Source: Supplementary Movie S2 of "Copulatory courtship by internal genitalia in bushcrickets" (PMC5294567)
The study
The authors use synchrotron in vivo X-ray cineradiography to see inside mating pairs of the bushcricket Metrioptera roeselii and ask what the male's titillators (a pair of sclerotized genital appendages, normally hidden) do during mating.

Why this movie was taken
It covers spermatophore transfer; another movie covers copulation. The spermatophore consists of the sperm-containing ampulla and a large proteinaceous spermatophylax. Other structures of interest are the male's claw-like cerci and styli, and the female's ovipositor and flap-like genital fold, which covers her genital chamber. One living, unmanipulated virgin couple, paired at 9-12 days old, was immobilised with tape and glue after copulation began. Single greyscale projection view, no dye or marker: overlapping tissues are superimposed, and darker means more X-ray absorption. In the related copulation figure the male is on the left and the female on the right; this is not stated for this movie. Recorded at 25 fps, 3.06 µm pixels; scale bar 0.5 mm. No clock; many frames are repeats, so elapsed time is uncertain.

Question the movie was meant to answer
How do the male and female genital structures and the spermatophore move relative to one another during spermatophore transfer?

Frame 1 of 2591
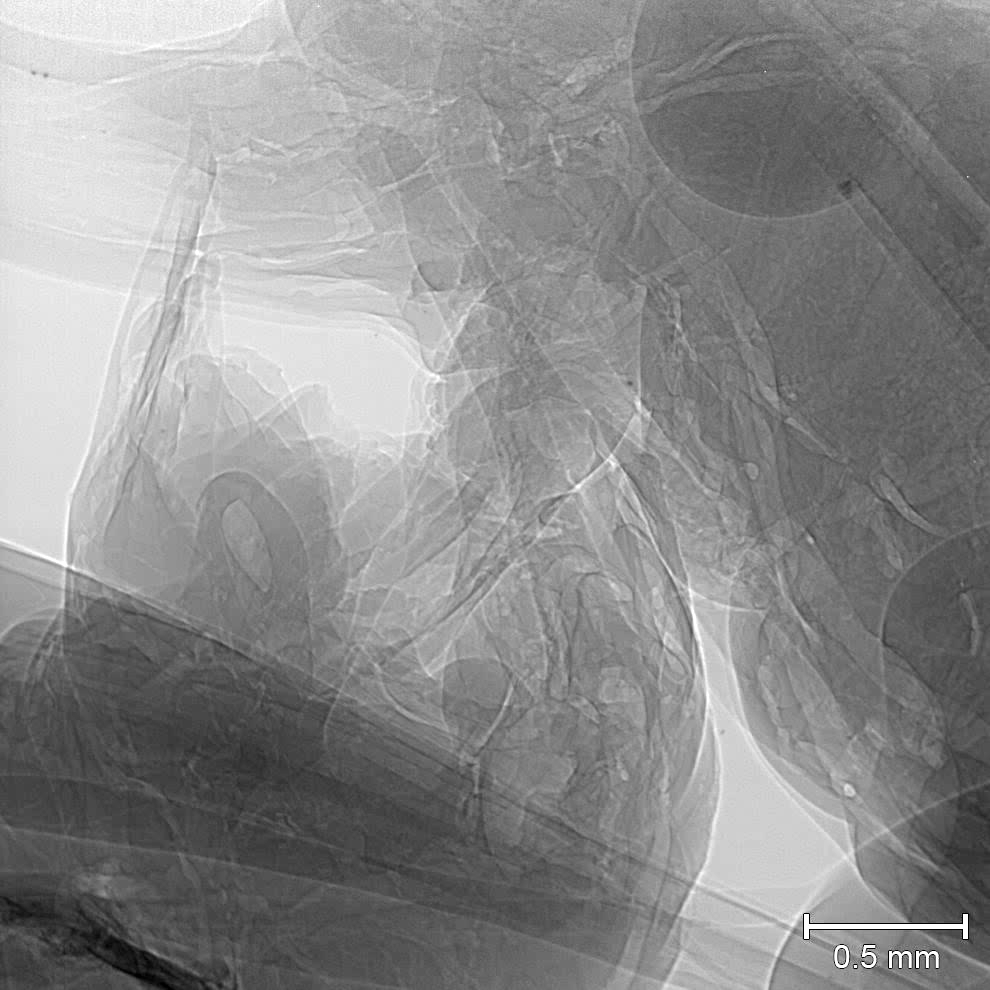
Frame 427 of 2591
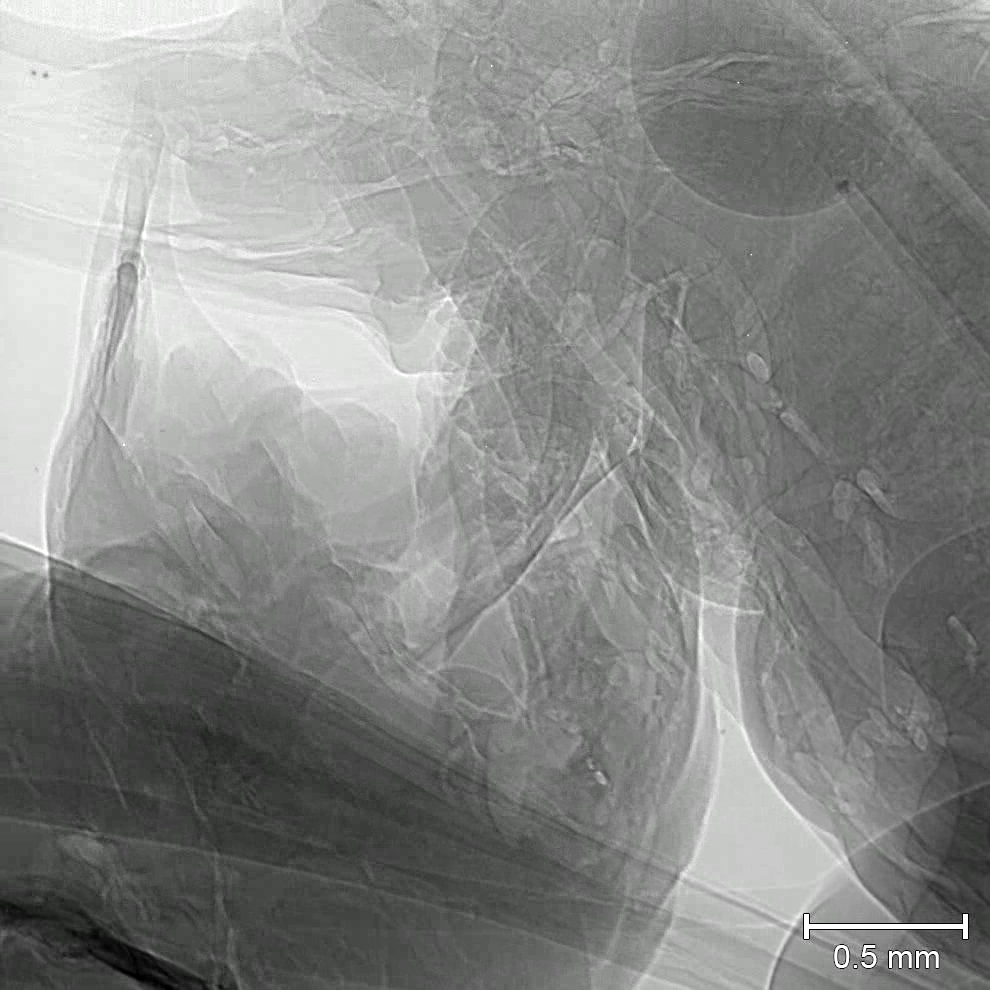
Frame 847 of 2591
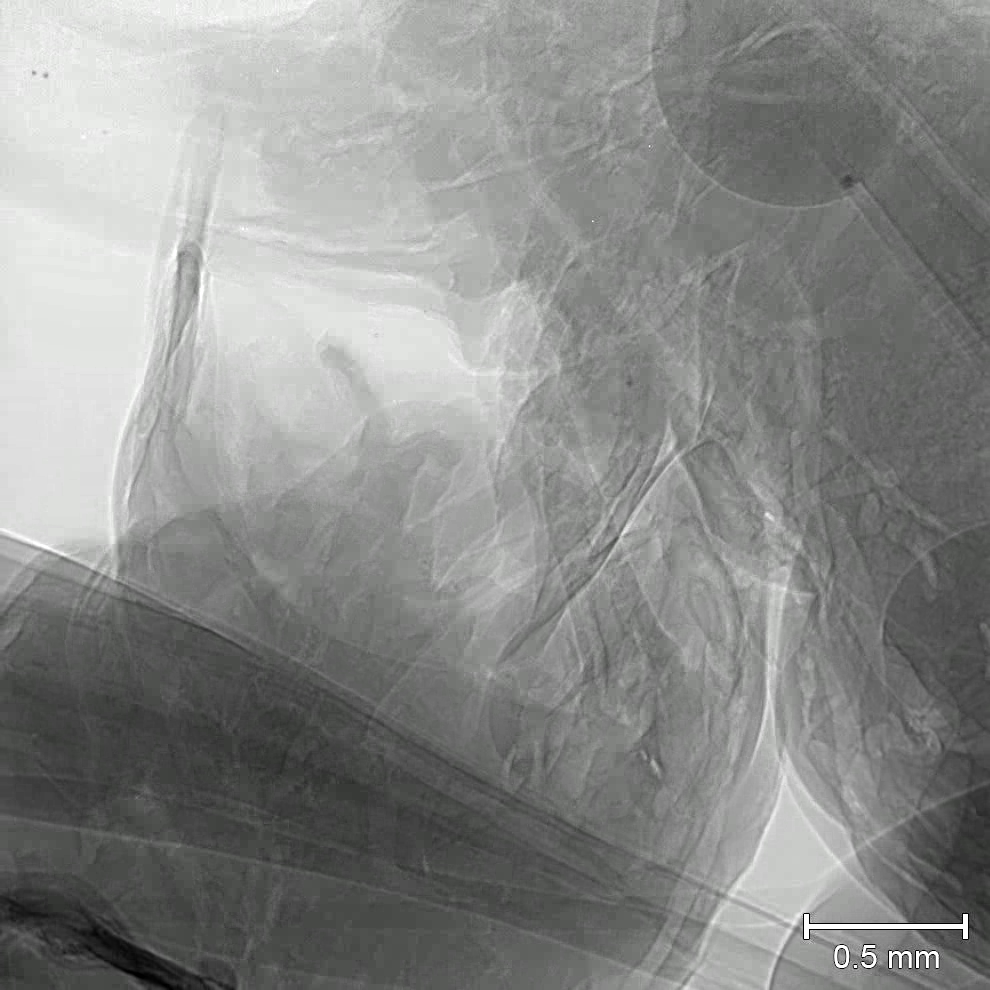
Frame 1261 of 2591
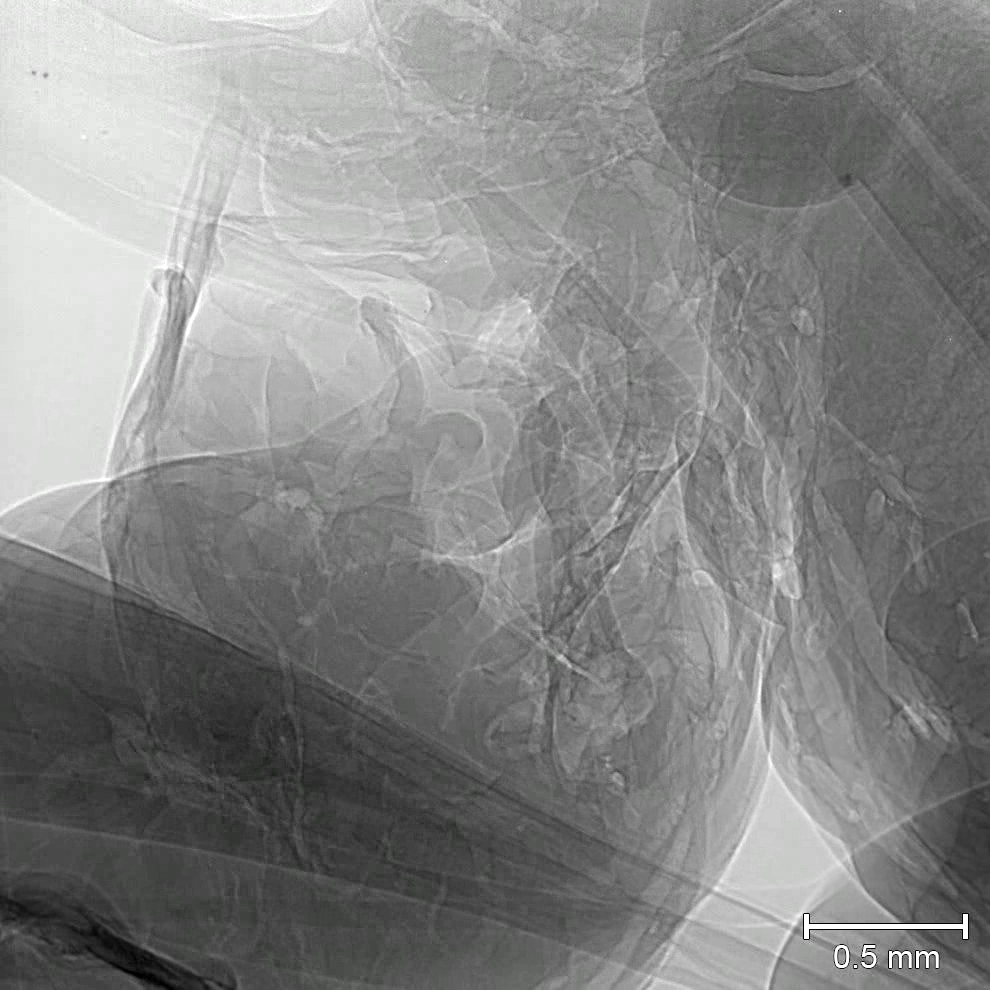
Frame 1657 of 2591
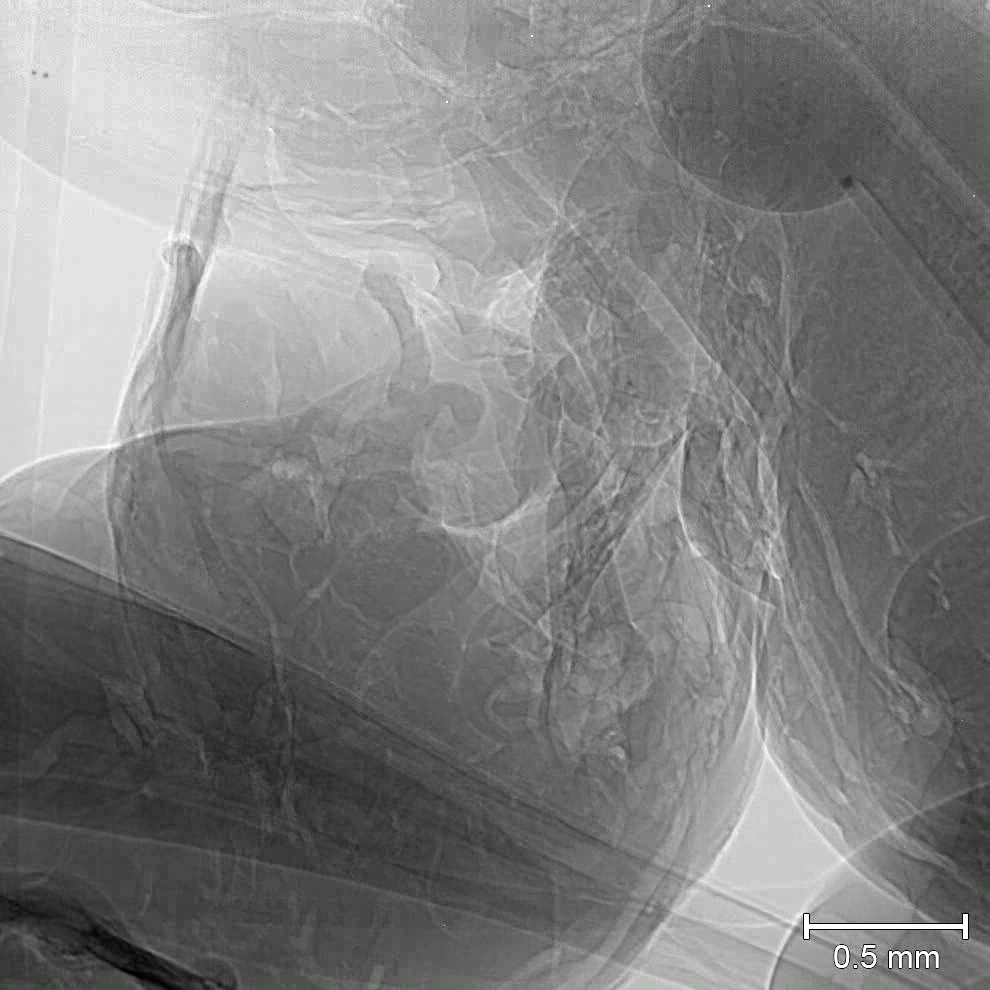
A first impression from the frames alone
The female's fold swings upright and its free end is carried away from the male as the ampulla comes out. In the outline near frame 70 the fold leans toward the male. In the outline near frame 2292 it is longer and nearly upright, and its pointed lower end lies roughly 0.5 mm farther toward the female. The unlabelled rod agrees: it runs at about 45-50 degrees in frames 209-427 and about 60 degrees from roughly 1261 on, when it also looks doubled or crumpled. The titillators flatten over the same period. Inference: the fold may be levered or pushed open in a lasting way, on top of the per-stroke movement in the notes. The titillators, the ampulla's pressure or the female's own muscles could each do it. The angle and position are my readings from contact sheets, and the outlines are the authors' interpretation.

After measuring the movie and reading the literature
Female bushcricket's genital fold is held further open
In the one X-rayed mating pair filmed at this stage, the flap covering the female's genital opening steepened by about 11 degrees while the male pushed out his sperm packet and almost stopped rocking with each stroke, which fits the authors' view that it is held open.

The female bushcricket's genital fold is a flap over her genital chamber. The first reader saw it lean toward the male early in spermatophore transfer and stand more upright late. What follows rests on one couple; no second transfer was filmed, and the copulation movie gave no usable track. Force and contact were not measurable.

The change itself is clear. The line along the fold's lower border, which coincides with the authors' outline, lies at a median of 48 degrees in frames 206-425 and 59 in frames 1476-1900. All 214 sampled live frames from 841 to 2180 exceed the early maximum; in the transition only 16 of 28 do. The difference holds at matched stroke phase. The tracker recovered artificial rotations of 3 and 5 degrees early and late. The fold also stops rocking: its stroke swing falls from 1-3 degrees to under one, while a landmark on the female's side keeps moving with the strokes. The camera did not move, and the female's abdomen turned the other way or by no more than about 2 degrees, so the reader's main refuter fails. Two details need correcting: of the 0.53 mm tip displacement only about 0.3 mm is swing, and the rod does not lengthen. 'Lasting' means while the pair is coupled: Fig. 3F draws the fold low after parting.

What moves it is less certain. Fig. 3A draws the cercus over the tissue wedge beside the fold. That wedge's edge advances on the female in the same sampled frame in which the fold steps up, about 536. Yet when the edge later returns to its early position, the fold reads 57.8 degrees rather than 49.1, without overlap. Male position may start the opening but does not account for the rest. The remainder fits the authors' account, in which the ampulla presses the titillators on to the fold. Against that as sole cause, the fold is already at 55 degrees before the ampulla is first outlined near frame 1031; but parts of the spermatophore are visible earlier, so order is unresolved. Female muscle remains possible.

The paper states the qualitative point and draws the outlines; it does not measure the tilt, its sustained part or the lost swing, and I found no such measurement in the papers searched. This is mainly a quantified confirmation, with an open question about whether the male's closing grip begins the opening.

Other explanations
1. Whole female abdomen rotates: about 5%. Measured turn is opposite or at most about 2 deg against about 11 needed; the two estimates disagree in sign and some patches drifted.
2. Male approach/cercal repositioning alone: about 12%. FOR: same onset frame; slow r 0.89 (206-520), 0.89 (1900-2180), 0.76 (1106-1340). AGAINST: slow r 0.18 (691-985), 0.50 (1476-1900), and about 9 deg remains at matched edge position. It may still cause the first step.
3. Female muscles hold the fold open: about 13%. Not excluded; a stiffly held fold would also stop swinging.
4. Overlap, tracking or out-of-plane tilt: about 5%. Tracker passes the rotation control and two filters agree, but a change of viewing angle of the fold cannot be measured.

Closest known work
Nearest: PMC5294567 (source, opened): same couple and same qualitative claim; new here are only the measured sustained angle, the loss of swing and the relation to the cercal region, in one couple.
PMC7069301 (opened at keyword passages): includes the same species; the female opens her subgenital plate after coupling, the male pulls close and inserts titillators, altered titillators provoke resistance; in the passages read, no internal imaging of fold angle.
PMC7688094 (abstract only, not opened): Metaplastes ornatus, male plate thrust into the female chamber; different organ and context.

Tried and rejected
Short-line (130 px) angle: jumped between the steep upper and shallower lower rod at 520-830; replaced by the 200-px line. The 520-690 swing may still be inflated by this curvature. Angles of the gap wall and right arm of the inverted V hit search limits. Upper female patch lost correlation late. Male-edge phase signal was weak and not used. S1 border track unreliable. Early scripts failed or returned nothing and were rerun.

